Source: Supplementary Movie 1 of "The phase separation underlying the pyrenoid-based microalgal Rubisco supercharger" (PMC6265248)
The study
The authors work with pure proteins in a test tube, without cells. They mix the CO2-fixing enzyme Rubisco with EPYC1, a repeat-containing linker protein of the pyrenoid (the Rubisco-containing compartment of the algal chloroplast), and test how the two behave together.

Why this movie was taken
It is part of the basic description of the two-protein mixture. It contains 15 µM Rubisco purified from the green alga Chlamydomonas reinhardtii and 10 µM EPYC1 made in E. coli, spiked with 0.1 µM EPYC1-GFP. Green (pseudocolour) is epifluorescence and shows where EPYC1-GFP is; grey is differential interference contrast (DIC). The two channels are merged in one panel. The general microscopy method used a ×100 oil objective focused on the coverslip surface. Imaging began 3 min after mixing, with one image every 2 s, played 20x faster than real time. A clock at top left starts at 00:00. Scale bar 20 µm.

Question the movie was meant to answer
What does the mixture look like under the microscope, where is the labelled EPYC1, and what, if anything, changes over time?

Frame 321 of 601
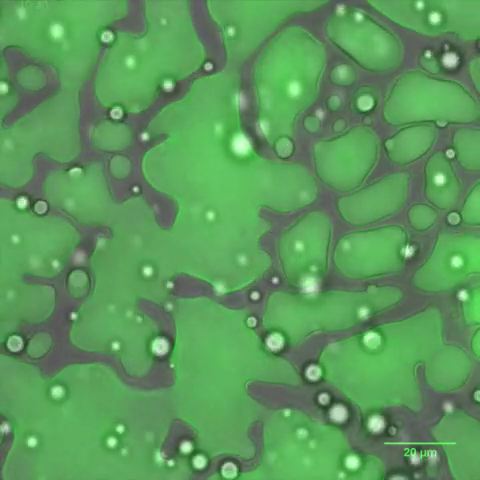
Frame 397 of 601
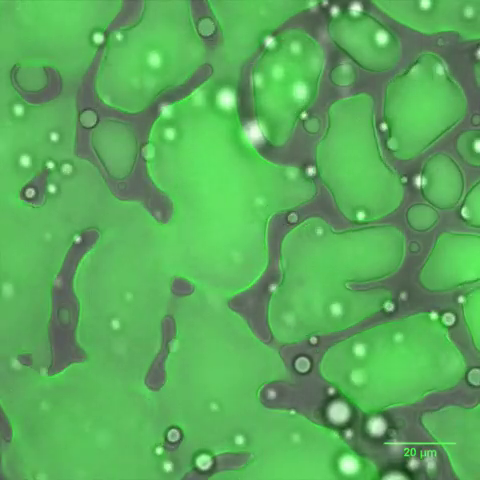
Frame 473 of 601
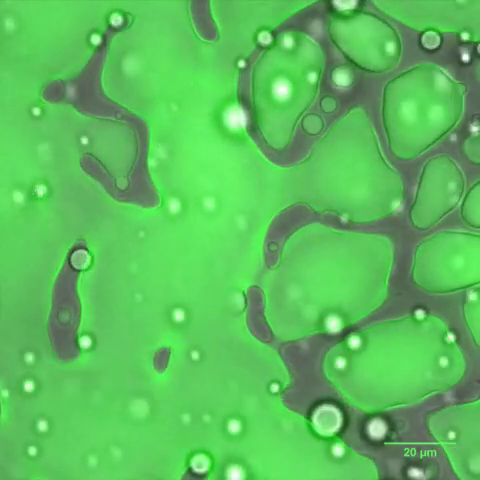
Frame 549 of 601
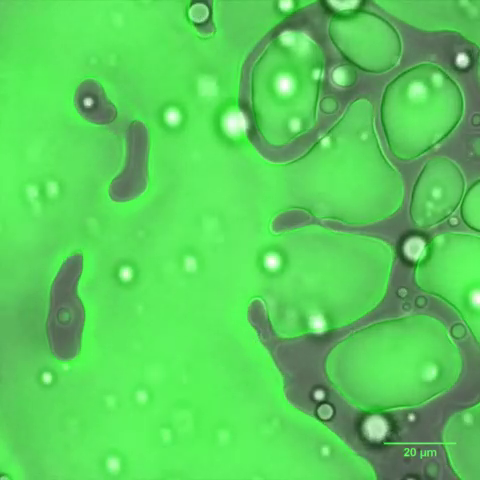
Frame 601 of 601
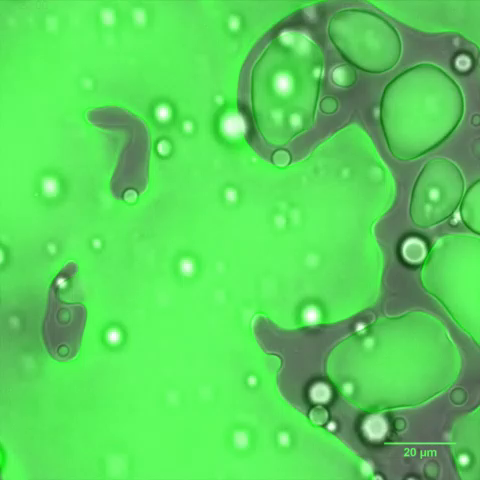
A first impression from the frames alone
Several late droplets stay unfused for minutes while most arrivals vanish into the film. Seen: most bright spots over the left film change or disappear between sampled frames about 34 s apart. At least three seem to persist from frame 463 to 601, about 4.6 min: one above the trio sheet, one over the upper-right island and one at the lower edge of the body right of centre. Arrivals followed earlier often merged within about 26 s. Inference: residence times may form two classes, or the barrier to fusing may rise as the film ages, for example through an EPYC1-rich or Rubisco-rich surface or slower bond exchange. Alternatives are slow film drainage, droplet height, or a fresh droplet replacing an old one at the same site.

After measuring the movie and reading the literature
A few droplets sit unfused for many minutes
In one movie, most Rubisco-EPYC1 droplets over the protein film vanish into it within about 40 seconds, but 33 of 1359 tracked spots lasted two minutes or more, and these were no more common late than early.

What could not be tested comes first. The movie has no depth information and no treated-glass control, so whether a waiting droplet touches the film is unknown, and the cause stays inferred. The paper's other movie has no film, so all of this rests on one recording.

When Rubisco and EPYC1 droplets settle, they fuse into a film spreading on the glass. The first reader noticed some late droplets that stayed unfused and wondered whether the film was growing harder to enter.

The droplets are real: all three named spots are continuous objects. They are not a late phenomenon. The lower-edge droplet is followed from frame 227, the rim droplet from 327, and the island droplet comes from a fusion involving one seen from 283.

Of 1359 tracked spots over the film, 1306 lasted under 60 s and 33 lasted at least 120 s. The loss rate falls from 0.08-0.10 per second to about 0.004. The drop survives four tracking settings, though the age at which it happens shifts. Times include the end of settling. Two regimes are supported.

Ageing of the film is not. Spots starting before and after frame 412 reached 120 s equally often (24/909 and 9/353, p=1.0). A weak late excess at 60 s depends on settings (p=0.06-0.90). The waiting droplets examined are still liquid: two of the three named ones fused with a neighbour in 4-8 s, and about 14 of the 22 residents that ended visibly flattened into the film.

Long residents move less than short-lived droplets at the same age and size (0.47 v. 0.71 um per 4 s, p=0.0015), but 4 of 23 do not. I favour pinning or holding away from the film, at about even odds. EPYC1's stickiness to coverslips offers an anchor. Against it, sites are not reused (2/33 v. 34/1306, p=0.22), one resident drifted 23 um, and some diffuse almost freely. Slow drainage of the trapped water layer is the main rival; a different surface on some droplets cannot be excluded because the green display saturates.

The paper uses the movie to show coalescence; none of the figures viewed reports waiting times. Delays at interfaces and arrested condensate fusion in simulations are known, so this is a modest new case. Z-stacks, passivated glass and fresh droplets added to aged films would decide the cause.

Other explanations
1. Slow drainage of the water layer beneath a droplet, about 25%. For: residents slightly larger early (sigma 3.8 v. 3.4 px, p=0.016); the common 5.6 px scale survives best at 240 s (0.109 v. <=0.018), though growth confounds this (scale grew in 20 of 33, shrank in 5). Against: most large film droplets also vanish within 40 s (survival 0.06-0.14). Untested: layer thickness.
2. Fusion barrier rising with film age (skin, slower bonds), about 6%. Against: 24/909 v. 9/353 at 120 s, p=1.0. For: a weak, setting-dependent excess at 60 s (p=0.06-0.90).
3. Distinct composition or surface of some droplets or patches, about 12%. Untested: one labelled component, saturated display. In 26 unsaturated long v. 1106 short spots green contrast does not separate them.
4. Replacement at one place, about 2% for the named three: continuous tracks.
5. Tracking artefact creating the two regimes, about 5%: survives four linking radii, but single tracks are flawed (2118 possibly false; 2159 to 3515 handover) and a new track starts within 10 px of a short track's end in 8.7% v. 3.2% at shifted places.

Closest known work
Nearest: PMC6265248 (source, opened): same mixture; fusion shown in seconds. Left as new: the residence-time distribution over the film and its lack of age trend, in one movie.
PMC6814372 (passages opened): time a droplet waits at an interface is set by thin-film drainage; same physics class, different liquids.
PMC11788481 (passages opened): simulated arrest of condensate fusion by slow sticker exchange; there arrest is general, here it concerns 33 of 1359 spots.
PMC9825591 (passages opened): EPYC1 adsorbs and nucleates on coverslips; possible anchor, no residence data in passages read.
PMC8924231 (passages opened): simulated coalescence v. ageing; no age trend here.
PMC11053090 (abstract passage only): condensate surface charge and coalescence stability.

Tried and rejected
Replacement (tracks gap-free). Ageing. Rim location as sole cause (edge distance 3.9 v. 3.3 um). Left v. right over the film (12/703 v. 21/656, p=0.08). Fixed anchor sites reused (2/33 v. 34/1306, p=0.22): not supported. Residents as general traps for neighbours: other tracks end near them at 0.018 per step v. 0.036 at shifted places, so no excess; fusion with neighbours is claimed only for cases seen. GFP content: saturated and no separation. The first per-track intensity list used a wrong index and was redone; a check returned nothing and was redone in checks.

